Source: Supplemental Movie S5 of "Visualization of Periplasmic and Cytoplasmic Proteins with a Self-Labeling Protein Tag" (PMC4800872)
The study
The authors fuse HaloTag, a protein domain that binds a synthetic fluorescent ligand covalently, to E. coli proteins and test it as an alternative to fluorescent proteins for imaging in the cytoplasm and the periplasm.

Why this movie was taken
It is one of several live-cell movies of tagged proteins. The cells carry, in place of the normal dsbA gene, a fusion of DsbA (a disulfide bond oxidase that is naturally exported to the periplasm) to HaloSS, a HaloTag variant with both cysteines changed to serine. Live cells were labelled with 0.5 µM TMR ligand, washed extensively and imaged on an agar pad by epifluorescence. The single grey channel shows TMR fluorescence, reporting the tagged DsbA. Exposure 2 s per frame; the printed clock runs from 0 to 198 s over 100 frames, so about 2 s apart. Scale bar 1 µm.

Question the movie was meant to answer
Where in the cell is the DsbA-HaloSS signal, how strong is it, and does it move or change over time?

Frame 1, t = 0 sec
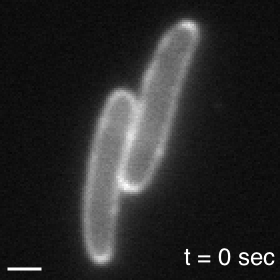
DsbA is the oxidase that puts disulfide bonds into proteins newly arrived in the E. coli periplasm, the compartment between inner and outer membranes. In other work, DsbA is exported co-translationally through the Sec channel; this was long credited to SRP, but ribosome profiling found early SecA binding and no SRP association (PMC9192764). It folds outside the cytoplasm and is re-oxidized by the inner-membrane protein DsbB. Here it carries HaloSS, which has no cysteines for this oxidizing machinery to mispair. TMR ligand bonds covalently to folded tag, so signal marks folded fusion, not DsbA activity; the movie asks whether that protein stays there, moves or fades.

At the start, both rods carry most of their tagged DsbA in the envelope, as a continuous rim around a dimmer interior, which fits successful export and a tag that folds in the periplasm. The interior glow is probably largely envelope above and below focus, though some unexported fusion cannot be excluded; unbound dye is less likely, since tagless E. coli kept virtually no TMR ligand in other work (PMC6536506). Several poles are brighter, perhaps from more periplasmic volume or curved envelope seen edge-on; the bright seam between the cells at least partly sums two adjoining envelopes. Neither cell shows an obvious septum. Small DsbA-sized proteins could diffuse far during a 2 s exposure, so the smooth rim does not mean the molecules are still.

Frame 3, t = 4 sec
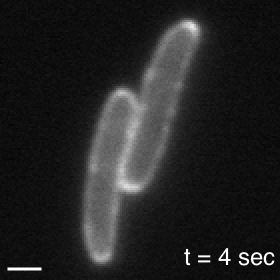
The tagged DsbA stays in the envelope of both cells while its signal begins to fade. Interiors and outer side walls lose about a fifth to a quarter in 4 s, the seam about a sixth, and the poles little or nothing beyond that. Covalently held TMR should not leave within 4 s, and neither cell changes shape or leaks a halo, so photobleaching under near-continuous excitation probably explains the loss better than export or degradation. Bleaching alone does not explain why the poles lose less.

The rim is also grainier than the earlier word "smooth" implied. Faint foci interrupt the side walls: one on the outer flank of the lower cell is visible at 2 and 4 s in nearly the same place, while others on the upper cell appear at different positions. A freely diffusing periplasmic protein should blur across much of the cell during one exposure, so the foci hint at a slower minority, perhaps clustered or membrane-associated fusion, or dye stuck in membrane. Two or three frames cannot separate movement from noise. The polar enrichment persists, as cell geometry or a slow pool would predict.

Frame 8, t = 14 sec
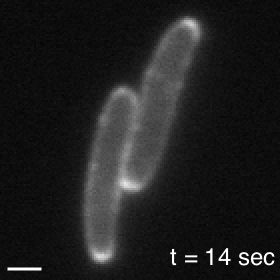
The tagged DsbA stays in the envelope as both cells keep fading, but the loss is uneven. By 14 s the side walls have lost roughly a third and the lower cell's upper pole has fallen almost as far, whereas the lower cell's far pole has lost nothing and both poles of the upper cell lose little, so these three now stand out. Bleaching of one well-mixed pool under even light would dim every region by a similar fraction, so the growing contrast at some poles hints that some polar fusion exchanges slowly with the rest, or that some collects there. Polar brightness also flickers, so net movement to the poles is not established.

The focus on the lower cell's outer flank remains near its original place through 14 s, and a second, nearer that cell's upper pole, recurs at nearly the same site from 8 s. Recurrence makes noise less likely and strengthens the case for a slow minority, perhaps clustered or membrane-held fusion, or trapped dye. Beads along its opposite wall at 12 s have largely gone by 14 s, so mobile and confined material may coexist. Neither cell grows or constricts visibly.

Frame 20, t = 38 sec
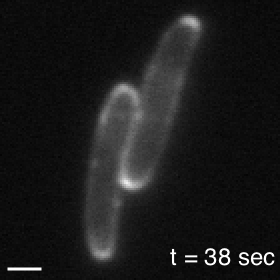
The tagged DsbA remains in the envelope and its total keeps falling, but part of it redistributes between sites. In the lower cell, the far pole holds its signal until 20 s and then loses about a quarter in a single 2 s step, while the opposite pole climbs from a low at 16 s to about two thirds brighter at 34 s, although the two cells together lose nearly a fifth of their signal over that time. Bleaching can only remove signal, so a brightening pole suggests labelled fusion arriving through the periplasm or along a membrane. The side walls do not sharpen or blur in step with the poles, which makes a focus change a weak explanation. The two poles of this cell do not share one stable pool; the upper cell's poles stay bright but fluctuate.

The outer-flank focus stays near its site through 38 s, flaring at 16 and 18 s and then weakening, as would happen if a few more labelled molecules were briefly held there, or if dye blinks. Another settles on the opposite wall by about 26 to 30 s and persists, whereas bright spots at 22 s, on the upper cell's outer wall and in the seam, are gone by 26 s. This range of lifetimes supports transient binding or clustering alongside a diffuse majority.

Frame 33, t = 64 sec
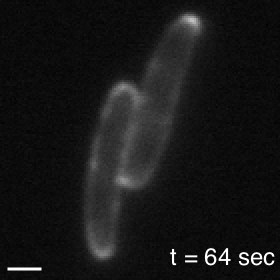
The tagged DsbA stays in the envelope as bleaching continues, and the upper cell's poles lose and regain labelled fusion over seconds. The pole beside its neighbour drops by more than a third between 38 and 44 s, regains most of that by 48 to 50 s, then falls again by 52 s. Its free pole is bright at 40 and 42 s, is near its lowest at 50 s, when the other pole peaks, and recovers by 56 s. Even bleaching could not restore either pole, so fusion probably leaves and returns; opposite changes at one time could also come from a tilt, but the poles do not keep to that pattern through the interval.

The foci differ in lifetime. The lower cell's inner-wall spot fades after 52 s and is barely visible by 60 s. A spot in the seam, which either cell could own, appears at about 40 s, keeps its place and is lost by 60 s. Flank spots on the upper cell at 52 s are gone by 56 s. The outer-flank focus lies about 0.2 µm nearer the far pole from 44 to 54 s and is back at its usual site from 56 s, as a molecule leaving and another binding, or a short confined excursion, would give; blinking dye remains possible. Neither cell visibly grows or divides.

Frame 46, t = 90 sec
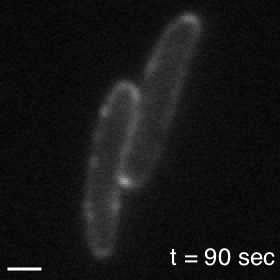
The tagged DsbA stays in the envelope, while the balance between the upper cell's poles shifts. Its free pole, bright at 64 s, falls by about 40% by 74 to 76 s and is a faint cap at 82 s, with one brief return at 88 s, while the corner of its other pole, against the neighbour, brightens at 66 to 68 s, then declines slowly but stays the brightest pole through 90 s. The whole-cell signal falls only about an eighth from 66 to 90 s, so even bleaching cannot account for the free pole. Slow exchange of a clustered or membrane-held fraction is likely; transfer from pole to pole is not shown, and tilt could contribute. The lower cell's far pole also dims abruptly, losing about a third between 84 and 90 s.

On the lower cell, the outer-flank focus keeps its site but weakens to about two thirds of its brightness at 70 to 80 s. A focus nearer the upper pole, close to the site noted from 8 s, is strong from 70 s and wanders within about 0.2 µm, suggesting loose local retention. A spot on the upper cell's outer wall at 72 and 76 s is lost by 82 s. Opposed spots at 90 s in the lower cell lie off midcell, with no constriction.

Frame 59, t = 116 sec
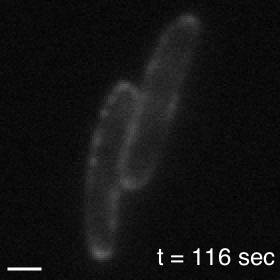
The tagged DsbA stays in the envelope while the upper cell's polar accumulation beside its neighbour disperses or bleaches. That patch is bright at 96 s, dips at 104 s, partly recovers by 108 s and is only a weak cap by 116 s, losing much more than the adjoining rim. Even bleaching would not produce the recovery, so the fusion there probably exchanges with the rest of the envelope, though blinking could contribute. This pole has been enriched since the start, with repeated dips, so the retention lasted nearly two minutes before failing, which suggests many short stays rather than a permanent polar anchor.

In the lower cell, the focus nearer the upper pole loses about half its brightness within one 2 s step, between 92 and 94 s, as expected if it held very few labelled molecules and one bleached or left. The outer-flank focus keeps both its site and, since about 88 s, nearly constant brightness. The opposed spots of 90 s are still paired at 96 s but no longer at 106 s, and no constriction follows, which argues against a division site. That cell's far pole brightens at 106 s, dims at 108 s and is bright again from 114 to 116 s, so its gain is a flicker rather than steady recruitment.

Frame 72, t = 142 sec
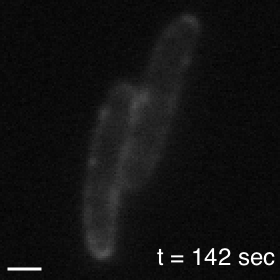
The tagged DsbA stays in the envelope, with another short-lived polar accumulation. From 120 to 124 s the lower cell's upper pole brightens into an arc by about a quarter while beads on its flank disappear; the arc weakens from 128 s and is nearly gone by 142 s. A gain above the bleaching trend suggests fusion gathered there and dispersed, probably in a slowly exchanging pool. The upper cell's free pole brightens at 118 and again at 124 s and drops by 128 s. A focus change shared by both cells is a weak explanation, because the lower cell's far pole and the upper cell's other pole do not rise with them.

The lower cell's outer-flank focus keeps its site through 142 s, to within about 0.1 µm, and has barely dimmed since about 90 s although the cells have lost a third of their signal. Steady brightness in a fading cell suits one or a very few labelled molecules held in place better than a large cluster with turnover. The focus nearer the upper pole is distinct again from about 132 s. Patches on the upper cell's outer wall shift position without a traceable path, and a patch on the lower cell's inner wall, just beyond the neighbour's pole, is bright at 124 and 134 s. The lower cell's far pole stays bright through 130 s, then drops. The patch at the seam's upper end at 142 s could belong to either cell.

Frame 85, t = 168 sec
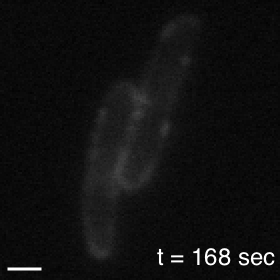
Part of the tagged DsbA now moves along the envelope as a traceable patch. It brightens at the upper end of the seam at 146 to 148 s, runs down the seam through 152, 158 and 164 s, and ends at 166 s as an arc round the upper cell's pole beside its neighbour, about 1.7 µm in 14 s from 152 s, or roughly 0.1 µm/s. The arc suggests the upper cell owns it, though in the seam either cell could. A diffuse cloud of soluble protein should spread within one exposure, so this is probably slow, membrane-held or clustered fusion. One such run can arise by diffusion: it corresponds to about 0.1 µm²/s, between values reported for a simple inner-membrane protein (0.4) and respiratory-complex domains (0.05) (PMC4276291). Polar signal gained by arrival also explains the arc better than focus does.

The lower cell's upper pole regains a bright arc at 146 s, weakens at 150 s, recovers at 154 s and is nearly gone by 164 s; its far pole peaks at 146 s and fades by 158 s. Its outer-flank focus keeps its site and brightness until about 164 s, weakens at 166 s and is lost by 168 s. Abrupt loss after steady brightness fits bleaching or release of one or very few molecules. The upper cell holds an outer-wall focus from 154 to 168 s that stays within about 0.4 µm, showing that it too can retain fusion locally.

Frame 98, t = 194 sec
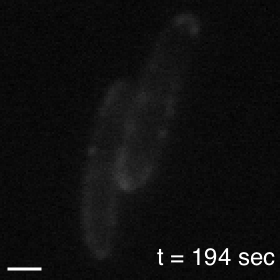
The tagged DsbA still occupies the envelope of both cells after more than three minutes, although only about a seventh of the starting signal remains, and polar accumulations keep forming and dispersing. The upper cell's pole beside its neighbour dims by 176 s, regains an arc by 180 to 182 s, dims at 186 s and brightens again from 188 s. The same cell's free pole also brightens modestly from 188 to 194 s, so a simple seesaw tilt explains this poorly. Exchange of a slow pool is my favoured guess, but with so few fluorophores left, chance arrival and departure of a handful of molecules would give the same flicker.

The lower cell's far pole is bright through 176 s and again at 186 s, so the fading noted at 164 s was temporary, but it is faint by 194 s. The long-lived focus on its outer flank does not resume. Brief spots appear along the same stretch at 170, 176, 178 and 180 s, up to about 0.5 µm apart, and another at 194 s lies about 0.3 µm nearer the upper pole than the old site, so these are probably other, more mobile molecules. The focus nearer the upper pole fades out by about 176 s. The upper cell's outer-wall focus weakens after 170 s and is gone by 178 s, with a spot near its old site at 194 s. Neither cell visibly grows or constricts.

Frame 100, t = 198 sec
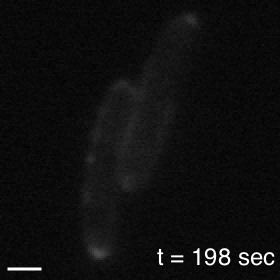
The tagged DsbA still lies in the envelope of both cells at the end, and part of it is still moving. The lower cell's far pole, faint at 194 s, gains signal at 196 s and becomes a bright cap by 198 s, about twice as bright, while the upper cell's pole beside the neighbour weakens. The upper cell's free pole keeps a compact spot throughout. New signal at one pole probably means labelled fusion gathered there, though a focus change could contribute.

The spot on the lower cell's outer flank shifts about 0.25 µm along the wall toward the far pole over three frames, while the cell outline stays put, and ends close to the site where the long-lived focus sat until about 166 s. A slowly diffusing molecule or membrane-held complex fits this movement, although different blinking molecules could mimic it. It does not mean that the earlier focus wandered: that one kept its site for most of the movie. The upper cell's outer-wall spot is lost by 196 s.

Overall, export to the envelope is stable for 198 s, the overall dimming is probably bleaching, and foci and poles change on a scale of seconds, with two flank sites holding fusion for far longer.

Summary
DsbA, the oxidase that gives periplasmic proteins their disulfide bonds, is exported co-translationally through Sec in other work, with SecA binding it early (PMC9192764). Here the cells deliver the DsbA-HaloSS fusion to the envelope, where the cysteine-free tag folds well enough to bind TMR. At 0 s both rods carry it as a continuous rim, brighter at several poles. The signal then falls steadily to about 14% at 198 s, probably by photobleaching: the cells keep their shape and release no visible halo, and the loss in 20 s (to about 63%) is like that of DsbA-Halo with TMR in a sibling movie (61%), whereas DsbA-sfGFP drops to 29%.

As the diffuse signal fades, a patchy minority emerges. The upper cell's pole beside its neighbour dims at 44 s, recovers at 50 s, stays enriched until about 108 s and is weak by 116 s. A patch runs down the seam from about 148 s and reaches that pole at 166 s, at roughly 0.1 µm/s. The lower cell's far pole brightens at 196 to 198 s. Flank foci last from seconds to minutes. Rapid diffusion of most fusion, with temporary retention of some, is my inference. Neither cell visibly grows or divides.

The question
The movie answers location fairly clearly, but strength and movement only partly. The tagged DsbA lies mainly in the envelope, best shown at 0 and 38 s; at this resolution the periplasm cannot be separated from either membrane, nor some cytoplasmic fusion excluded. The signal starts well above background and is weak but detectable at 198 s; without unlabelled or calibrated controls, it gives no protein amount.

The signal does change and part of it moves: compare the seam at 148, 158 and 166 s, and the poles at 38, 44, 50 and 198 s. Brightening against the bleaching trend suggests redistribution. A common focus change is a weak explanation, because the poles do not brighten together or in step with side-wall sharpness; tilt, blinking and, late on, chance among few labelled molecules remain. Rapid diffusion of the main pool is not resolved in 2 s exposures.

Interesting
1. Polar fusion gathers and disperses over seconds, and once a patch can be followed along the seam into a pole. It could be clustered or membrane-held fusion exchanging with the rim; the run corresponds to about 0.1 µm²/s, in the range of membrane proteins and their complexes (PMC4276291). I am fairly confident that redistribution contributes, less so about its carrier. Bleaching one pole and following recovery, with a second envelope marker to control for focus, would test this.

2. The lower cell's outer-flank focus stays close to one site until about 166 s. From about 90 s its brightness is nearly constant while the cells lose almost half their signal; then it vanishes within about 4 s. The second focus, nearer that cell's upper pole, loses about half its brightness in one 2 s step at 92 to 94 s. This is how one or a very few fluorophores behave, so each site probably holds single fusion molecules for a minute or more: bound to DsbB, a substrate or cell wall, or misfolded. Trapped dye is less likely, given how little tagless E. coli retains (PMC6536506), but is not excluded. Faster single-particle tracking, a dsbB deletion and untagged cells given TMR would help.

3. Focus lifetimes vary widely, and spots on the same flank after 168 s are brief and mobile, which could reflect several binding states or merely blinking, to which TMR is prone (PMC11301680). Confidence is low. Tracking fixed and live cells with a different Halo dye, and a DsbA active-site mutant, would distinguish dye behaviour from binding.

